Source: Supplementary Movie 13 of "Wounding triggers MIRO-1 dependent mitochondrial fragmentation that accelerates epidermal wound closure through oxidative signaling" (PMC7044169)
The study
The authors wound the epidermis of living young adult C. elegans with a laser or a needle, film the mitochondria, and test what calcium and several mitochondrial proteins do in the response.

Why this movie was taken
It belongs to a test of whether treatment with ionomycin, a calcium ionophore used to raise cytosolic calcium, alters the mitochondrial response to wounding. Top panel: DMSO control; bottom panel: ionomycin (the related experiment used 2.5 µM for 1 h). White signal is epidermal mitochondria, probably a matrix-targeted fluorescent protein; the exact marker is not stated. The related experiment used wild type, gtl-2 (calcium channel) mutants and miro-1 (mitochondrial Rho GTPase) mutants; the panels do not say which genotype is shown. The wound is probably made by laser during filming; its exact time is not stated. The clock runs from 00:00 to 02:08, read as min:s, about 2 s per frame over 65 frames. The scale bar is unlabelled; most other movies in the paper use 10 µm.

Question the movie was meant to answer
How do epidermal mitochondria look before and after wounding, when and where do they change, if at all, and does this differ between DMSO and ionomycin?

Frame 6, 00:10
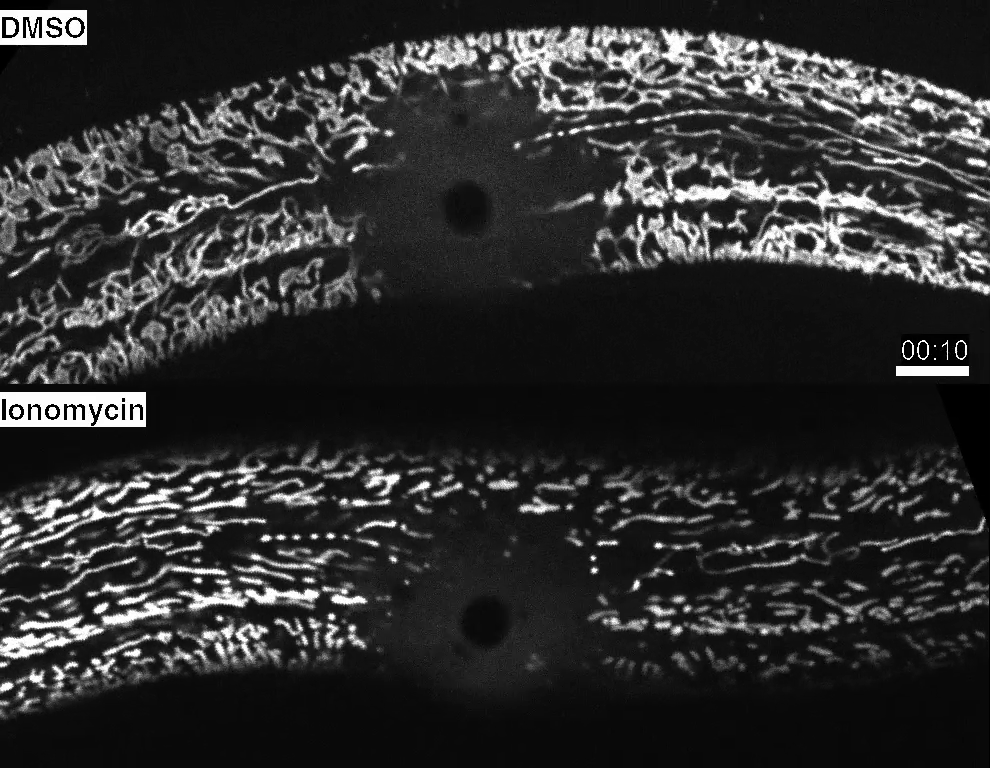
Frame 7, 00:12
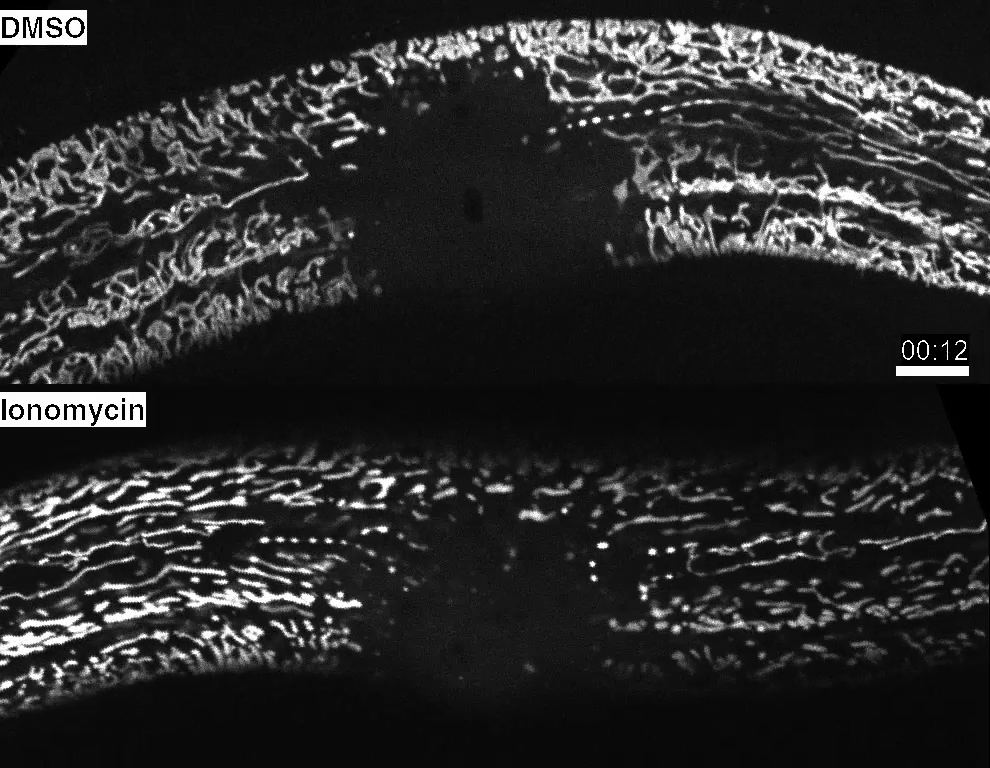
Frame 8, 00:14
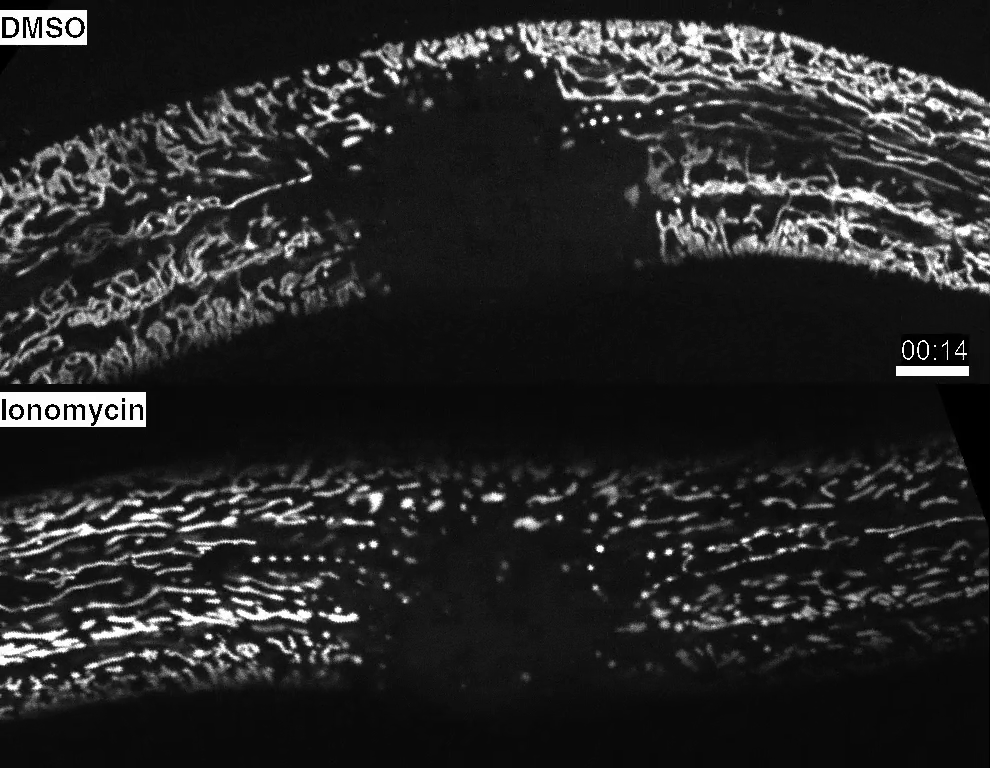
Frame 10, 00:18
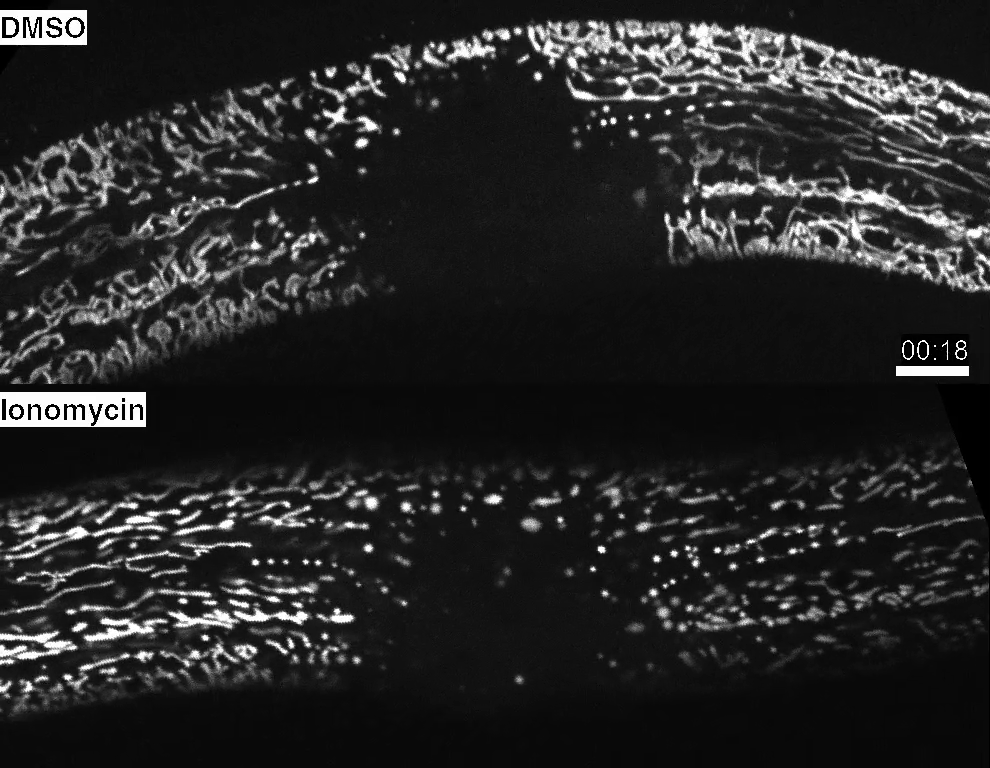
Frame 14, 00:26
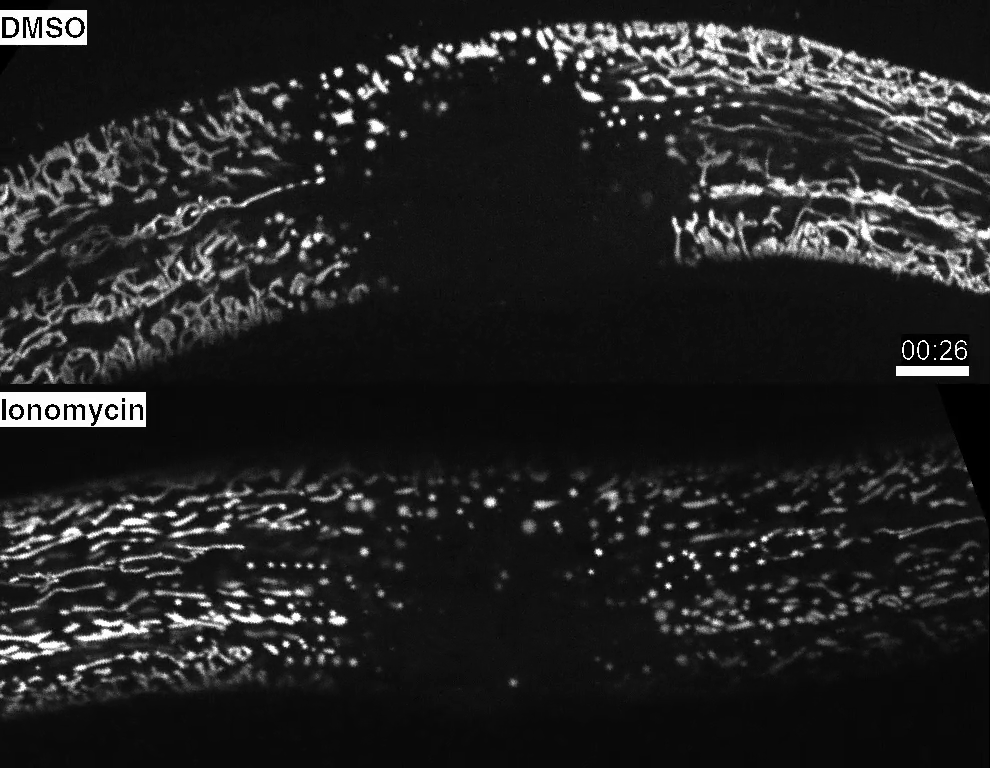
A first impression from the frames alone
The bead row appears to coarsen: spacing grows early and later some beads dwindle while a neighbouring pair stays bright. Seen: beads are closely spaced at 00:10 and wider apart with darker gaps by 00:12-00:18, then about a quarter of a scale bar apart. From about 01:16, two adjacent beads near the wound remain bright while several next to them look small and faint. Established: a tube pearled by tension or osmotic shock can coarsen as fluid moves from smaller to larger beads through fine necks. Inference: unequal shrinkage would suggest the beads still exchange matrix, so apparent fragments could be connected for over a minute. That offers a mechanism that needs no DRP-1. Tissue stretch, bleaching or tilt of the row could mimic it.

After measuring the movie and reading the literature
Beaded mitochondrion: no feeding seen, one bead shifts
Beside a laser wound in a worm's skin, one thread-like mitochondrion became a row of beads that did not visibly feed one another, but faint light lingered in two of the five gaps we measured and, about a minute later, one bead moved away from the thread towards its neighbour, as if one link had given way.

The decisive test, bleaching or photoconverting one bead and watching its neighbours, cannot be done on this movie. What follows is one row of beads in one animal, described in the source as gtl-2.

A smooth axial mitochondrion right of the wound is beaded in the first wounded frame and a row of round beads two to four seconds later. The first reader's row is real; its coarsening mostly is not. Matched one to one, the centres do not move apart from frame 6 to frame 8; the gaps darken as beads round up. Six tracked beads remain six, and spacing is nearly constant from frame 20 to frame 30. The bright pair was bright and its small neighbours small from the start. All six dim, to 0.51-0.74 of their frame-15 volume, and none gains. A tiny seventh bead vanishes, but its bright neighbour loses light too. Loss is not strictly proportional, yet isolated blobs vary as much. Net feeding of large beads by small ones is not supported; balanced exchange is untested.

Two things remain. First, faint light lies in two of five gaps, D-E and E-F. It exceeds nearly all segments moved to dark areas (about 1% or fewer reach it up to frame 42), and D-E exceeds spot overlap at frames 43-50. Three gaps show little, and the measure can be fooled by surrounding objects. Second, between frames 33 and 41 bead E moves about 1 um towards D, while six other tracked spots move under 0.1 of that or about so. E-F light is lost over the following frames, but no clean break is seen before the move, and E had crept slightly earlier. A surviving neck pulling E after another failed is my inference; drift, flow or transport remains possible.

Bead rows are also visible in the ionomycin panel and in one of five other movies. I have not shown the gap light or the shift in any other row; my search for movers missed E itself.

The source scores rounded, separate objects and shows DRP-1 independence. Its outer-membrane images after wounding show ring-shaped outlines, some touching, too coarse to tell contact from a neck. I found nothing there about spacing, links or recoil. Pearling is established, and the review I opened leaves later neck scission open; force-driven breaking or retraction of a thin tubule is known in cultured cells. What is left is one suggestive event.

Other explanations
1) Coarsening by matrix flow from small to large beads (about 8%). For: Z vanishes beside bright A; A, B keep slightly more signal. Against: 0 of 6 beads gain, A loses during Z's loss, 0 mergers, A-B gap at background. Balanced exchange with no net gain is not excluded.
2) All beads severed early, E drifts (about 30%). For: A-B and C-D gaps dark, B-C no more than 3.7. Against: D-E and E-F gap light; E's move is about tenfold larger than any neighbour's.
3) Stretch or tilt (about 10% for early spacing, under 5% for E). The right-hand tissue shifts as a block of 11.6-11.7 px between frames 7 and 8; F moves 0.5 px relative to D while E moves 7.2.
4) Bleaching, defocus, clipping explain the unequal dimming (about 75%, part of the best explanation). Isolated blobs in the DMSO panel: N=26, median 0.88, IQR 0.72-1.13.
5) E moved by a motor or by flow, not a tether (about 25%, overlaps 2). One event cannot decide.

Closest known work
PMC13627768 (opened in passages), nearest: a review of mitochondrial pearling, beads on a continuous tubule driven by tension versus bending; it says later neck scission is unresolved and that a matrix contour alone is not proof of membrane continuity. Same: beading of a tubule. Left as new: unequal loss of gap light and one late bead shift, in one row after wounding.
PMC10998583 (opened in passages): pulling force draws a thin tubule from a mitochondrial body, which then disconnects or retracts, with DRP1/MFF. Same: thin neck, break or retraction. Differs: cultured cells, one tail not a bead row; wounding fragmentation here is DRP-1 independent in the source.
PMC12586885 (Sturm 2025): tried, not in the open collection. PMC11853634 (abstract opening only): light-induced pearl-necklace mitochondria. PMC7044169 (source): DRP-1 independent fragmentation; no bead mechanics found.

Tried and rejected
Early spacing growth: rejected. Net small-to-large transfer: not seen, 0 of 6. Spot overlap as the source of D-E light: insufficient at frames 30-55, sufficient at 60-65; the model overpredicts the clipped A-B pair, so it is weak there. Moved-segment null and non-neighbour pairs: D-E and E-F stand out from the null and from short pairs of 13-25 px that lie over dark ground (at most 3.8), but long pairs score up to 19.2 and some pairs near other bright objects score strongly negative, so the measure is sensitive to surroundings. Size-dependence of dimming: no consistent sign (rho 0.30, -0.40, -0.35, -0.05, 0.13). Search for more shifts: inconclusive, it missed E; one ionomycin hit viewed, no clear single-bead shift.

